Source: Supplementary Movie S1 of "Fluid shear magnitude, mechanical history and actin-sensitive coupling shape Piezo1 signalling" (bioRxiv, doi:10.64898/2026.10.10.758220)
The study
The authors grow monolayers of engineered human HEK293T cells in microfluidic channels, apply controlled fluid shear stress, and image GenEPi, a doxycycline-induced reporter made of a low-affinity GCaMP tethered to the mechanosensitive channel Piezo1. They vary shear strength, repeat the stimulus, and perturb actin.

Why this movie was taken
It compares untreated cells (left, Control) with cells given 0.1 µM Latrunculin A, an actin-perturbing drug, for 5 min and then washed (right, Lat A). Both receive eight cycles of 60 s without flow then 240 s of flow at 2.5 dynes/cm²; a FLOW ON label marks flow. Green is GenEPi, brighter when calcium enters close to Piezo1; the paper treats bright GenEPi puncta as Piezo1 clusters. Frames are confocal maximum-intensity projections over about 20 µm depth, about 4 to 5 s apart in the paper's live imaging. Printed clocks give cycle, time from flow onset and elapsed time for each panel (0 to 2461 s left, 2503 s right). Scale bar length and flow direction are not stated.

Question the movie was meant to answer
How does the GenEPi signal behave during repeated flow, and does it differ between control and Latrunculin A-treated cells?

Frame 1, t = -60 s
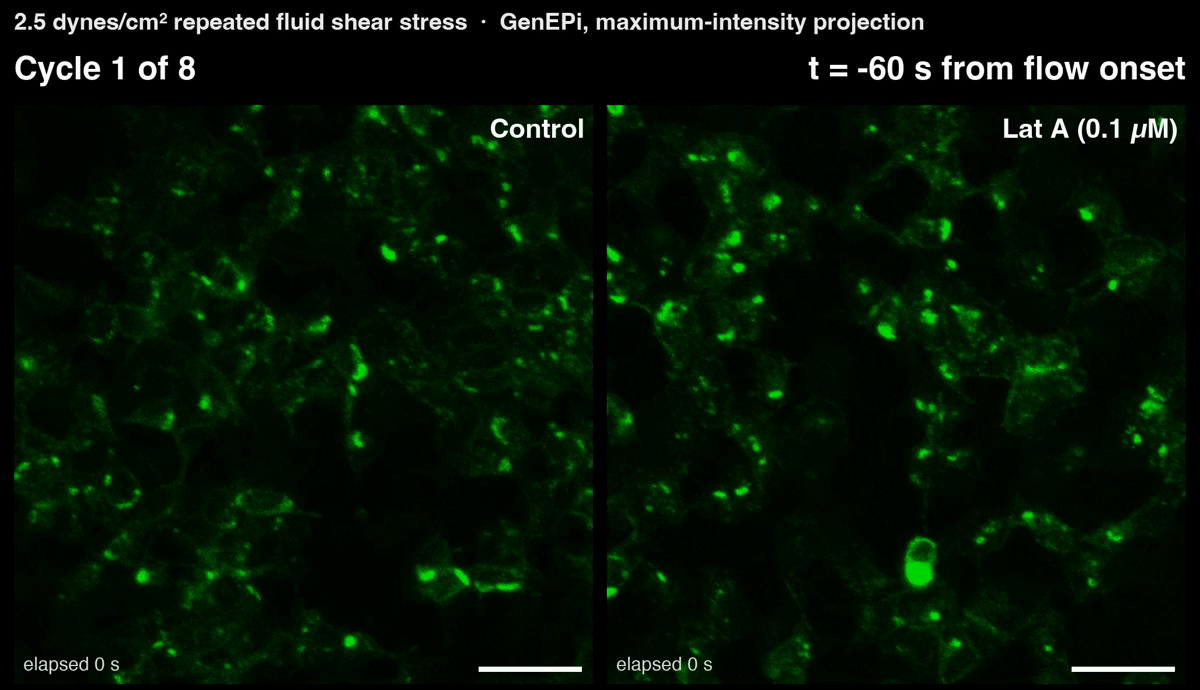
These HEK293T monolayers carry Piezo1, a trimeric cation channel that opens when membrane tension rises, fused to a low-affinity GCaMP. Flow drags on the exposed cell surface; channels that open admit calcium, which reaches high concentrations only near the pore, so GenEPi should brighten mainly where Piezo1 itself conducts. Cortical actin, attached to the membrane, can both transmit force to the channel and shield it. Latrunculin A sequesters actin monomers, and this low, brief, washed-out dose probably weakens the cortex rather than dismantling it. Eight flow cycles will test whether the response repeats, fades or builds, and whether actin shapes it.

The cells are now at rest, 60 s before the first flow. Piezo1 is already unevenly distributed: both monolayers hold bright puncta and short patches, many along cell borders, with fainter reporter tracing membranes and filling some cell bodies. Dim gaps probably hold cells expressing little reporter. Resting brightness combines the amount of reporter with its calcium occupancy, so a bright punctum need not be an open channel, and some may be intracellular pools. The Latrunculin-treated cells show somewhat larger, rounder patches, and one rounded cell is intensely bright, perhaps overexpressing or unhealthy. Without a pre-drug frame, these differences cannot be assigned to actin loss.

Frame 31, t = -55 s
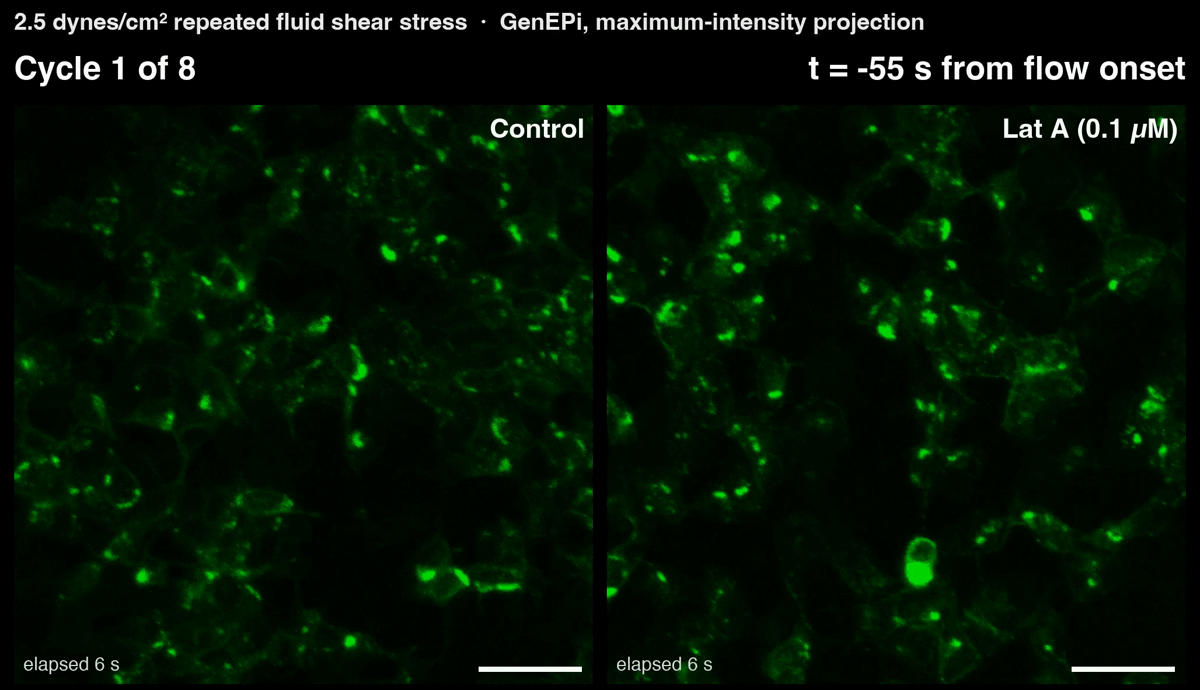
Both monolayers stay at rest: over about 6 s without flow, the GenEPi puncta and border patches keep their places and nearly the same brightness, and the small differences are no larger than expected from noise or slight focus change. No cell shows a calcium rise spreading through it.

This steadiness says something about the puncta. Calcium beside a pore disperses within milliseconds of closure, and GCaMP-type sensors generally dim within about a second or a few. Single brief Piezo1 openings should therefore flicker between frames, whereas these puncta persist. They are probably dense reporter pools with baseline fluorescence, perhaps with some sustained calcium binding; brightness alone cannot separate the two.

The Latrunculin-treated cells are just as steady, with no visible blebbing or retraction, which fits a mild effect on the cortex, though one interval is too short to exclude slow change.

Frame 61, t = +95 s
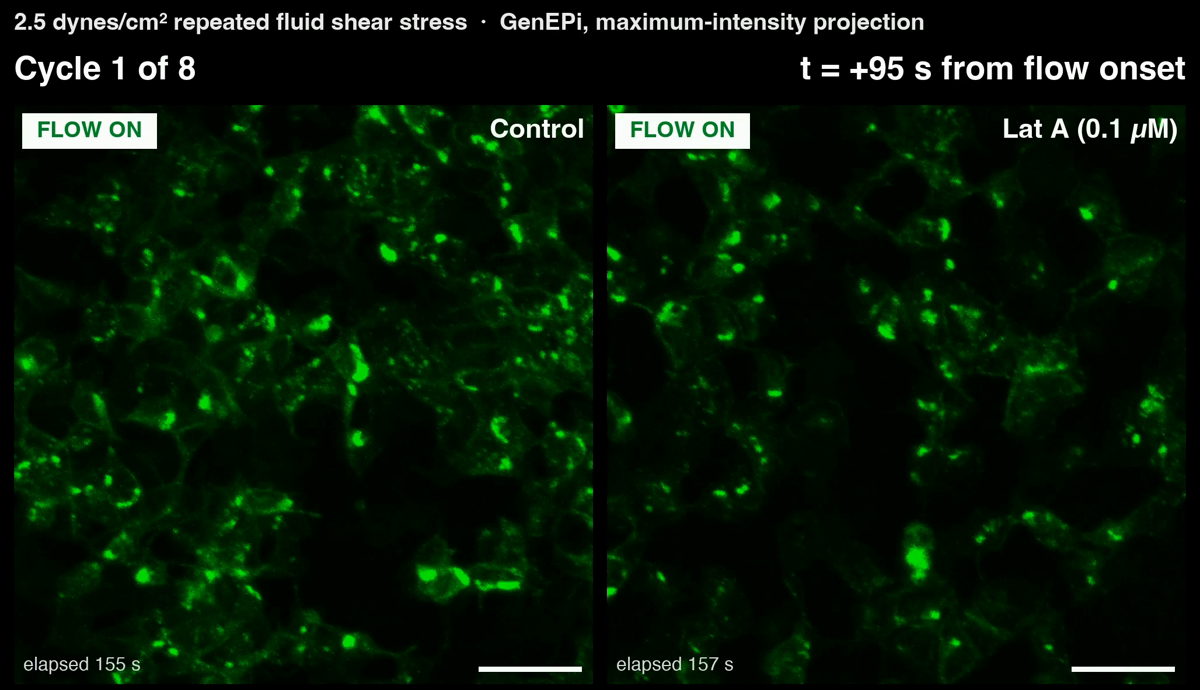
Flow switches on a sustained GenEPi response in the control cells, which suggests that shear is opening Piezo1 there. Over the last minute before flow their puncta fade by about 5%, as bleaching would cause. Within 15 s of onset they are nearly half brighter, and by 95 s they reach about 1.6 times the pre-flow level, close to the 1.61-fold shear response first reported for GenEPi (PMC10356793). The same puncta and border patches brighten in place, and many small puncta and faint cell outlines emerge, so most of the rise probably reflects calcium binding to reporter already present rather than large-scale channel movement. Piezo1 currents typically inactivate within tens of milliseconds of a step stimulus, so a plateau this long implies repeated openings or incomplete inactivation across many channels.

The Latrunculin-treated cells show no such rise, even briefly. Their patches fade as much as the control's before flow, lose a further 3 to 4% in the first 15 s of flow, and keep fading to about 9% below their pre-flow level at 95 s; most of this is probably bleaching. The bright rounded cell shrinks and loses part of its rim. Disrupting actin sharply reduces Piezo1 currents evoked by indenting HEK cells, although it sensitizes channels in membrane patches (PMC4735864), so a weakened cortex may transmit less shear here. A raised baseline or fewer responsive surface channels could also blunt the response.

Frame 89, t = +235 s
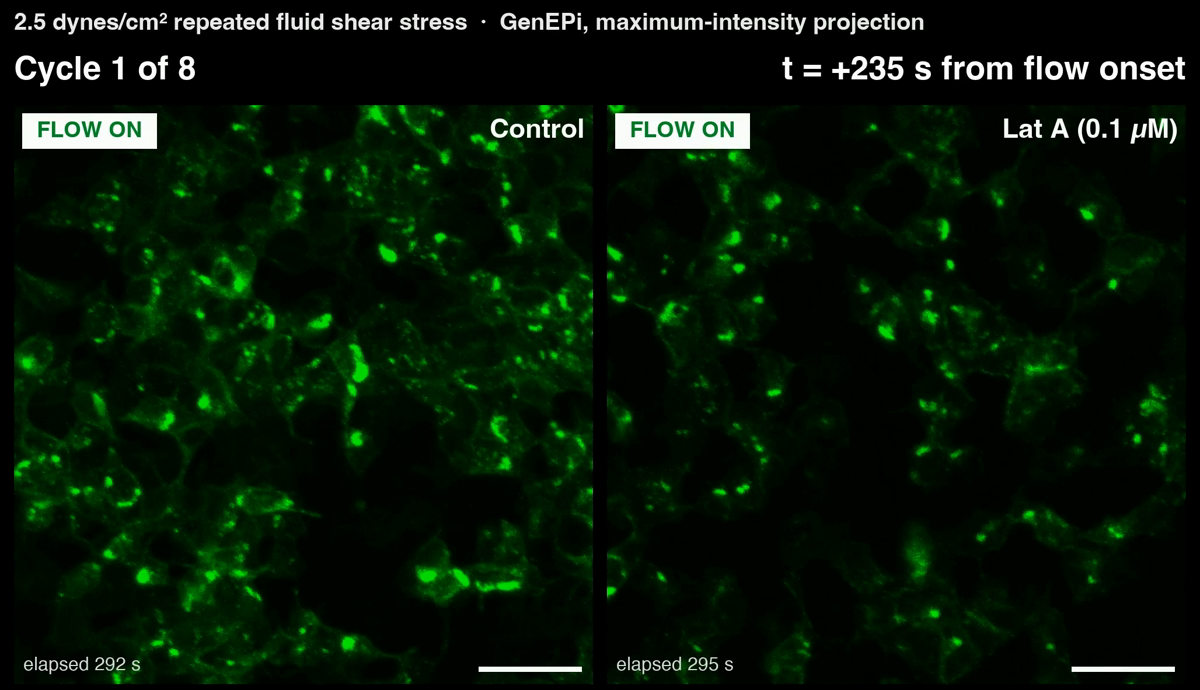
The control cells hold their shear response through nearly four minutes of flow, with no clear decay. The same puncta, border patches and faint cell outlines stay lit from 95 to 235 s, creeping up a few percent to a broad peak near 190 s and then levelling. Calcium pumps continually clear the entry zone, so a plateau probably means ongoing influx, with Piezo1 channels reopening or failing to inactivate fully as clearance keeps pace. A broader cytosolic calcium rise could add to it. The pause in flow will test whether the signal needs continuing force.

The Latrunculin-treated cells show no delayed rise: their patches keep their positions and fade by roughly another tenth, a little more slowly than before flow began. That fits bleaching better than a further loss of calcium entry, and it means their response does not look merely slow. The rounded cell is the exception, fading and blurring much more, mainly after 140 s. It is probably moving out of the imaged depth or losing its contents through damaged membrane, so its dimming should not be read as Piezo1 closing.

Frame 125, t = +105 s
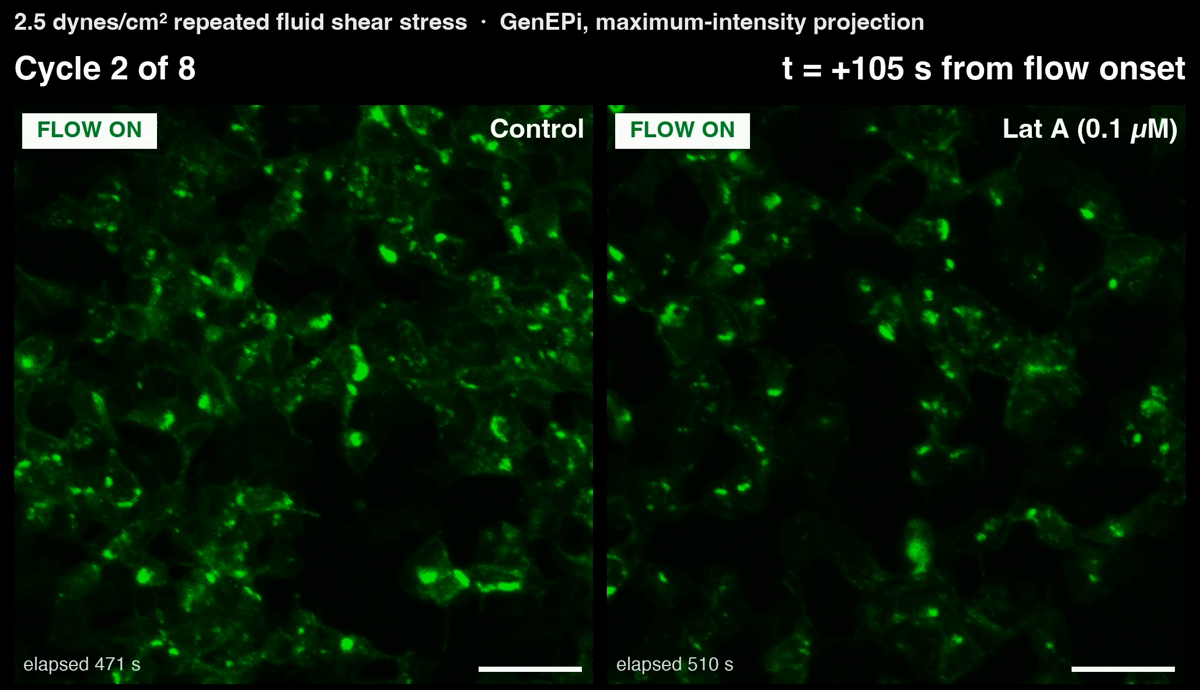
The control cells' GenEPi signal depends on continuing force, but a one-minute pause does not fully release it. Once flow stops, puncta and faint cell outlines dim in place, more by 45 s than by 15 s, and just before flow returns they still keep nearly half of the first rise. They brighten again by about a sixth within 15 s and hold until 105 s at a plateau clearly below the first. Piezo1 therefore remains responsive, though the smaller second step allows some loss. The fall outlasts typical GCaMP unbinding, so calcium probably clears slowly or membrane tension relaxes gradually. One small rounded spot brightens early in flow and then fades, perhaps a local calcium transient.

The Latrunculin-treated cells run the other way: patches are brighter at rest and lose 3 to 4% within about 15 s of flow returning. Their recording has a break of about 40 s at the end of the first flow period, and the step up at rest, including the rounded cell's recovered brightness and rim, is complete in the first frame after it. The rounded cell then fades, slowly at rest and faster under flow. Leaking contents is therefore an unlikely cause. It has probably moved out of the imaged depth and back, but whether flow release or restarting the recording restored it cannot be told. Displacement could also affect its neighbours, so their dimming is weak evidence for Piezo1 closing.

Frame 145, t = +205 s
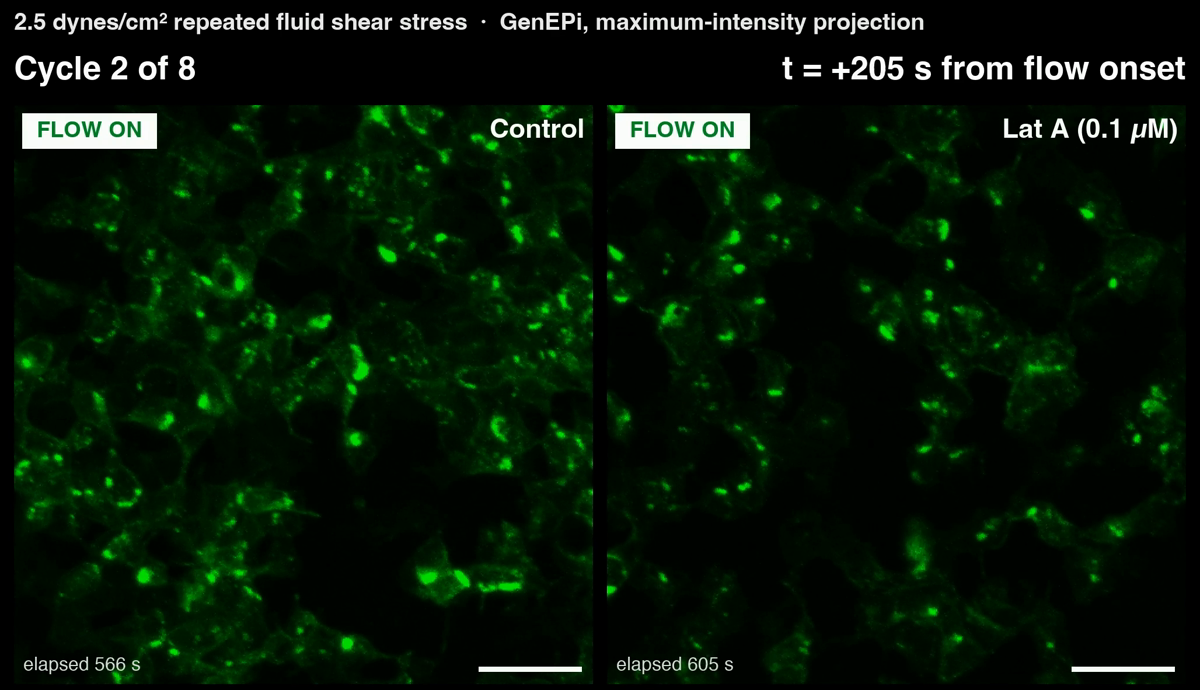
The control cells largely sustain the second plateau. From 105 to 205 s of flow, puncta, border patches and faint outlines keep their places while puncta fade smoothly by about 5%. Bleaching could account for that, as the cells faded at least as fast at rest before any flow, so there is no clear sign of adaptation yet. Calcium entry and clearance seem nearly balanced, as in the first cycle. Clusters that neither spread nor merge suggest that the dense Piezo1 pools stay in place over minutes, perhaps through scaffolding or cell contacts, although this spacing cannot resolve exchange of single channels.

The Latrunculin-treated cells show no delayed rise and also fade by about 6%, so slow dimming is shared by both monolayers and need not mean channel closure. The rounded cell dims and smears far more while patches in nearby cells remain sharp. That makes a large field-wide focus drift unlikely, although a tall cell at the edge of the imaged depth would be hit hardest by a small one. It may be loosely attached and yielding slowly to drag; its loss of signal still says little about channel gating.

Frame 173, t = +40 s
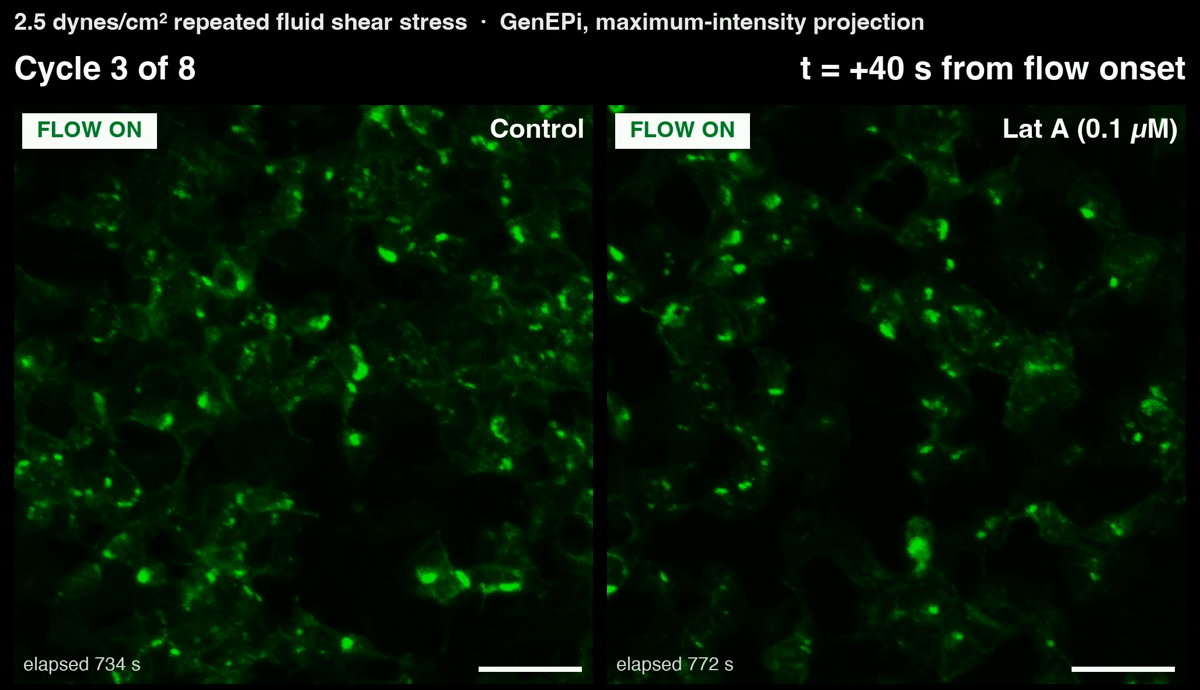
The control cells begin to lose calcium signal before force stops. In the last 35 s of the second flow period their puncta fade by about 5%, roughly three times faster than in the preceding 100 s, and then dim further through the pause. Their third response is weak and short: puncta brighten by only about a tenth, peak within 5 to 25 s, and by 40 s are already falling, well below the second plateau. Repeated loading may be reducing Piezo1 opening through lasting inactivation or cortical adjustment, or calcium clearance may have become stronger. Bleaching would also lower the signal, but not shorten a response within seconds. My view that Piezo1 remains responsive therefore needs qualifying.

The Latrunculin-treated cells again brighten slightly at rest and lose about 4% within 15 s of flow, with no rise. The rounded cell has its body and rim back in the first frame at rest, then loses them faster under flow. Both records skip roughly 25 s around the cycle change, so early events after flow stops cannot be timed, and the rounded cell's return has once more coincided with a break in recording.

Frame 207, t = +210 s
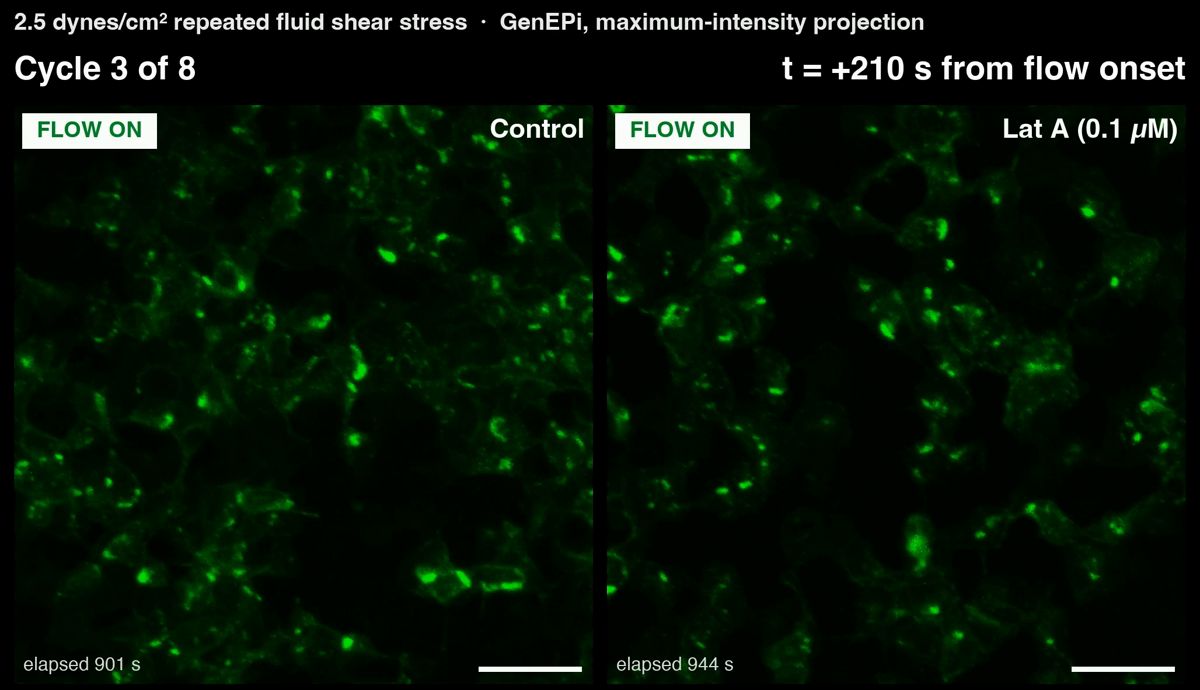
The control cells now lose their remaining response while force continues. Puncta and faint cell outlines dim in place, mostly between 40 and about 125 s of flow, then nearly level off; by 210 s the brightness is back to about its level before the first flow. The decline that began late in the second flow period has thus run through most of the third, and my view that these cells adapt little under force holds only for the first cycle and most of the second.

Less calcium is probably reaching the reporter, either because fewer Piezo1 channels reopen as inactivation builds up or the cortex stiffens, or because calcium-activated pumps clear it faster. The puncta keep their positions, so the clusters have not visibly dispersed. Bleaching alone fits poorly with this early-weighted fall, which is two to three times steeper than the slow fade seen on the second plateau, but a slight focus change could contribute.

The Latrunculin-treated cells only continue their slow fade, by under a tenth, so the difference between the two monolayers narrows mainly because the control response is lost. Their rounded cell dims and smears further.

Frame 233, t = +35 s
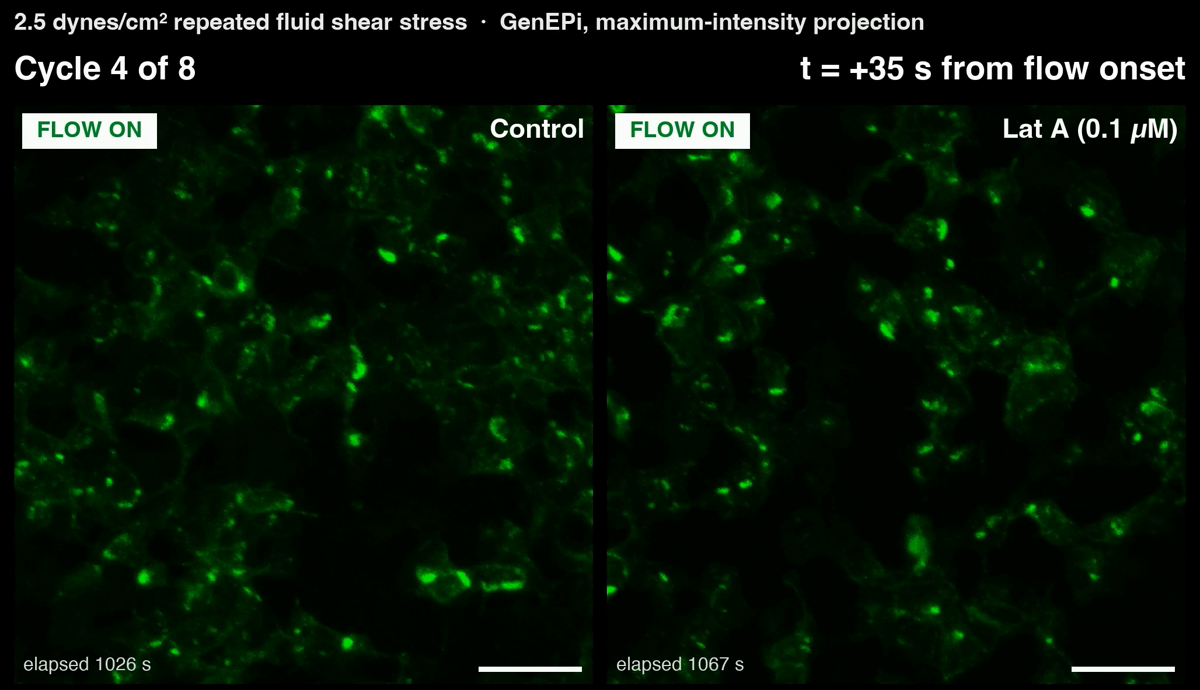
The control cells still respond to force, but a 60 s rest does not restore their earlier response. GenEPi dims only modestly during the pause, mainly in faint outlines and small puncta. It rises by only 1 to 2% by 15 s of renewed flow and gains nothing clear by 35 s, ending near or just below its late third-cycle level. The small fall at rest suggests that much of the flow-dependent signal had already gone before flow stopped.

Ordinary Piezo1 inactivation usually recovers within seconds without force, so it alone fits poorly with this persistent weakness. A slower change is more likely: longer-lasting desensitization, cortical remodelling that shields the channels, or stronger calcium clearance. Bleaching could lower the signal but not cause its return with flow. The main puncta keep their places, giving no sign of widespread cluster loss.

The Latrunculin-treated cells respond in the opposite sense: patches brighten gradually by about 4% through the pause and lose this within 15 s of flow returning. The change is small and tied to force, so cells or the focal plane may shift slightly with flow. The rounded cell does not recover in this pause, and this time the recording has no break. That weakens the idea that releasing drag is enough to bring it back.

